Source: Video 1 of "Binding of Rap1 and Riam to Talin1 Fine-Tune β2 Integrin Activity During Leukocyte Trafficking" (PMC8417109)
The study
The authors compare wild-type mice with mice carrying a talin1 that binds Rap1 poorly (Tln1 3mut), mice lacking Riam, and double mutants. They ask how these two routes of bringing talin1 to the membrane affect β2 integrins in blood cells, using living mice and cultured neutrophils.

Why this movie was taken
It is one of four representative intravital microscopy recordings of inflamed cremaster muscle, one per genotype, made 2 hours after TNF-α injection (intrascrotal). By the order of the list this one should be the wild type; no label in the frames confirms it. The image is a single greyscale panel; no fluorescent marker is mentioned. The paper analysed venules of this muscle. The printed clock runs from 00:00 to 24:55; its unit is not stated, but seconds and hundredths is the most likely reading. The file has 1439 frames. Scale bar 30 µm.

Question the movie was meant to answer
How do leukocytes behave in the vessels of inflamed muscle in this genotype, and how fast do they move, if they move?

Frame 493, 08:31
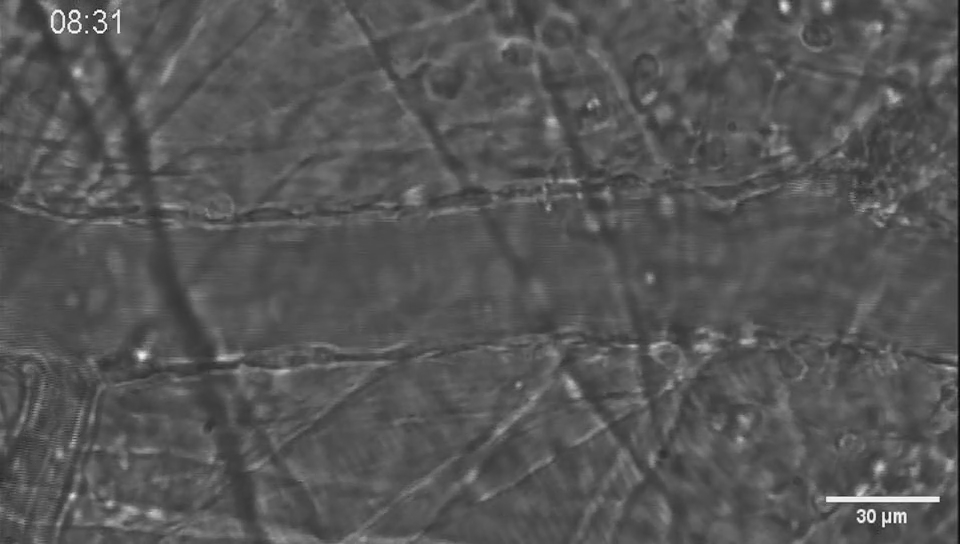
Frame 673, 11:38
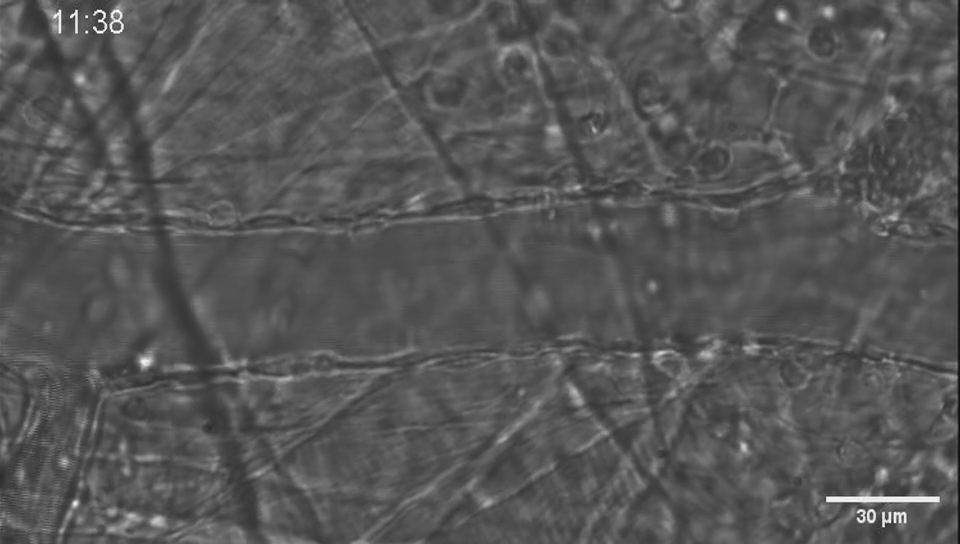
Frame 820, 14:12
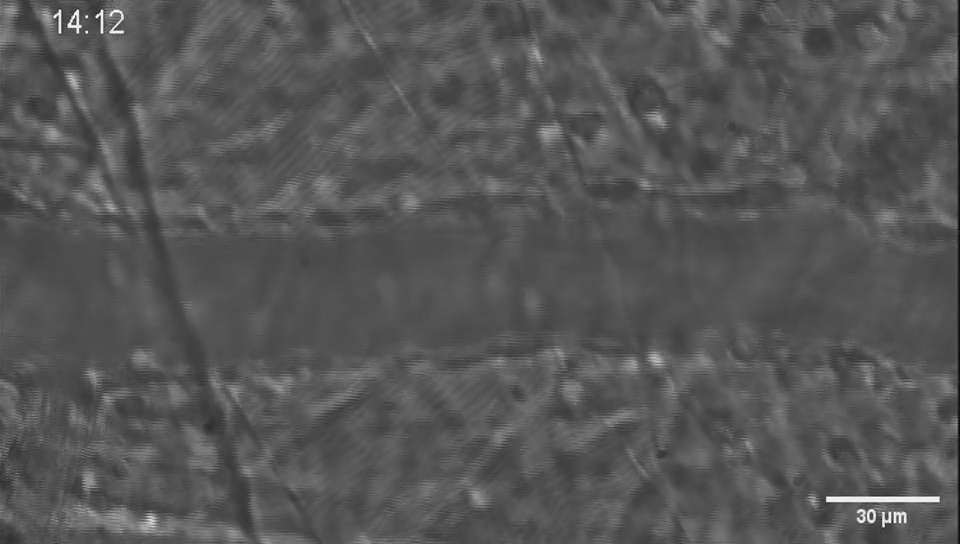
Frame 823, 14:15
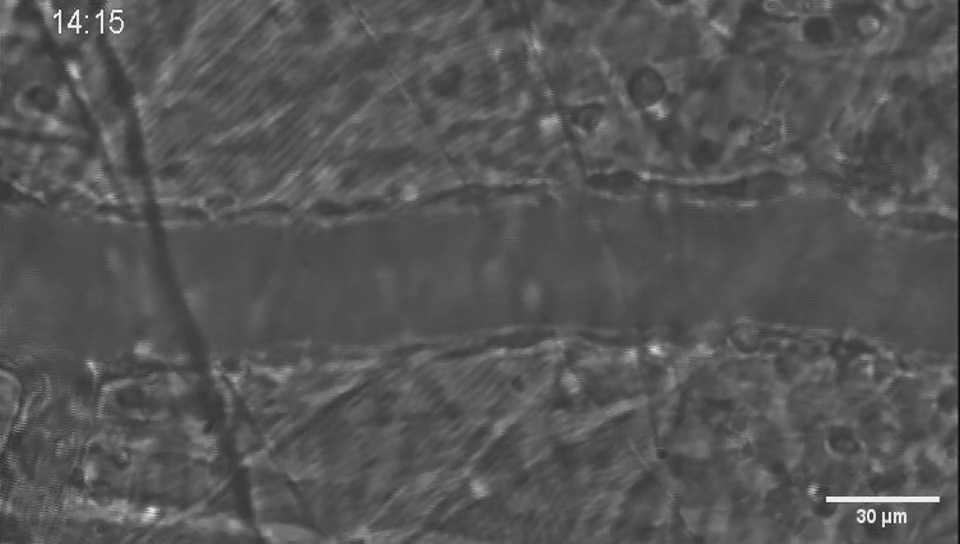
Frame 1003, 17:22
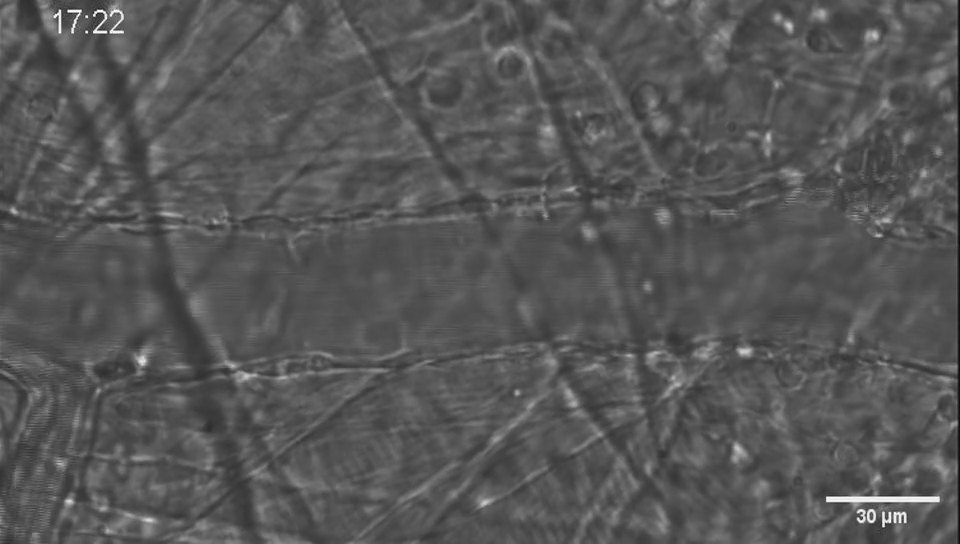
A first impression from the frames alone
One leukocyte passes from fast travel to slow rolling, then keeps slowing. My track shows about 22 µm in the first 25 clock units, a roughly sevenfold slowing by 11:38, and only about 7 µm more by 13:47. This looks like the step from loose tethering to integrin-braked slow rolling, caught in a single cell. Integrins engaging ICAM-1 under talin1 control are known to slow rolling. That they act here is inference: local ligand density or low shear below the tributary could also brake the cell.

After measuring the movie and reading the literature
A rolling white blood cell brakes beside tributary
One white blood cell slows about nine-fold as it passes a side branch of an inflamed vein and then seems to keep slowing, but a few other tracked cells also change speed several-fold in either direction, so this looks like ordinary uneven rolling and does not show what the brake is.

Untested first: no blockade, integrin reporter, ligand map or shear measurement exists in this film, so the cause of braking cannot be tested. What can be tested is the motion of one cell.

That motion is real. After registration (fixed spot stable within 1 px), one leukocyte enters at the right along the lower lip of the tributary, rounds the corner and continues across the mouth. Its kymograph is continuous, so two joined cells are unlikely, though its appearance changes during refocusing. Speed falls from 0.79 µm per clock unit in frames 607-622 to about 0.25-0.28, then 0.08-0.09 around 11:38, and about 0.03-0.05 later: about 9-fold by 11:38. The later 7 µm is reproduced. The first 22 µm, however, take about 50 units, not 25; the fall is stepwise, and the final stretch is faint.

The clock's second field rolls over at 60 in all four movies, so it is not hundredths. Taking the unit as 1/60 s gives median velocities of roughly 7 to 13.5 µm/s, the scale of Figure 2A. The fit is imperfect: Videos 2 and 3 are out of the paper's order, and the fastest segments exceed the plotted range. Minutes and seconds would fit far worse. On this inferred unit the cell goes from about 47 to 5 and then 2-3 µm/s, a passage from fast to slow rolling, ending near the speed of one neighbour.

It is not a special event. One more cell in the same movie speeds up and then brakes from 2.2 to 0.33 µm/unit far from the tributary. In Video 2, two of two chosen cells brake four- and eightfold, one after first accelerating; in Video 4 the one cell measured accelerates about sevenfold. No single cell was tracked in Video 3. These are picked examples, not frequencies, but they show that large changes in both directions occur. Lower shear at the tributary mouth also remains possible.

Integrin braking is consistent with known biology: LFA-1 with ICAM-1, through talin-1, slows rolling, and slow rolling in TNF-treated cremaster needs E-selectin and β2 integrins. Braking in the presumed talin mutant of Video 2 does not discriminate, since that mutant rolls almost normally on average. Tether breakage alone can cause jumps in speed.

The source paper plots rolling velocities and discusses integrin-mediated deceleration, without a within-cell time course. What is left as new is a single example. The observation is confirmed with one corrected number; the slow-rolling description is reasonable; the integrin cause is unproven; the phenomenon is already known.

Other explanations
These overlap with the motion description and with each other. (1) Local flow at the confluence, about 40%: the fast phase ends at the corner of the mouth (x about 890) and the slow phase lies across it (x 830-860). Against: 1 other cell brakes far downstream, so a tributary is not required. Shear not measured. (2) Ordinary velocity fluctuation from tether breakage or patchy ligand, about 40%: cell B rises 0.66 to 2.2 then falls to 0.33; Video 2 cell a rises 0.09 to 1.08 then falls to 0.27; Video 4 cell rises 0.22 to 1.5. (3) Integrin engagement as the main brake, about 25%: fits established biology but untested; 2 cells in Video 2, presumed Tln1 3mut, brake as well. That mutant rolls almost normally on average, so this neither refutes nor supports it. (4) Two cells joined, about 8%: kymograph continuous, but the look of the cell changes during refocus at 637-652. (5) Drift or focus artefact, under 5% for the main drop: static spot moves 1 px; movement in depth could exaggerate the late slowing.

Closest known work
Nearest opened: PMC8417109 (source; passages) - same preparation, per-cell rolling velocities and integrin-mediated slow rolling; differs only in giving no within-cell time course. PMC9025114 (opened, passages) - review: LFA-1 binding to ICAM-1, via talin-1, lowers rolling velocity; same concept. PMC4411303 (opened, passages) - slow rolling in TNF-treated cremaster depends on E-selectin, LFA-1 and Mac-1; perturbation evidence, population velocities. PMC4928115 (opened, passages) - tether breaks in rolling neutrophils cause forward microjumps in vitro; a cause of abrupt speed changes. It cites Damiano et al. 1996, on variation in velocity of leukocytes rolling within venules (title only, not opened). Left as new: only one more single-cell example, at a tributary mouth.

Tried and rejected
A check failed (registration argument) and a check returned nothing; both redone. Comb (interlace) bursts as an independent clock: periods near 4-5 distinct frames in Videos 3 and 4, but no clean single period in the main movie and possible aliasing, so not used. In a check the ridge tracker lost cells B and C; those values are discarded. B was redone with waypoints, with values after frame 991 not used because they sit on a fixed edge; C has too few reliable points from 1222 to 1246 and is not counted. The ring above the upper wall near x 715 was considered as the reader's cell and rejected because it does not travel. The small luminal bright cell near y 290 was considered and rejected: it lacks the strong early fast phase. Slope medians under-read fast cells and depend on chosen bands. Searches 25, 26, 33, 34 and 36 found no paper on single-cell braking at confluences; this is a weak negative, since only titles and abstracts were searched.

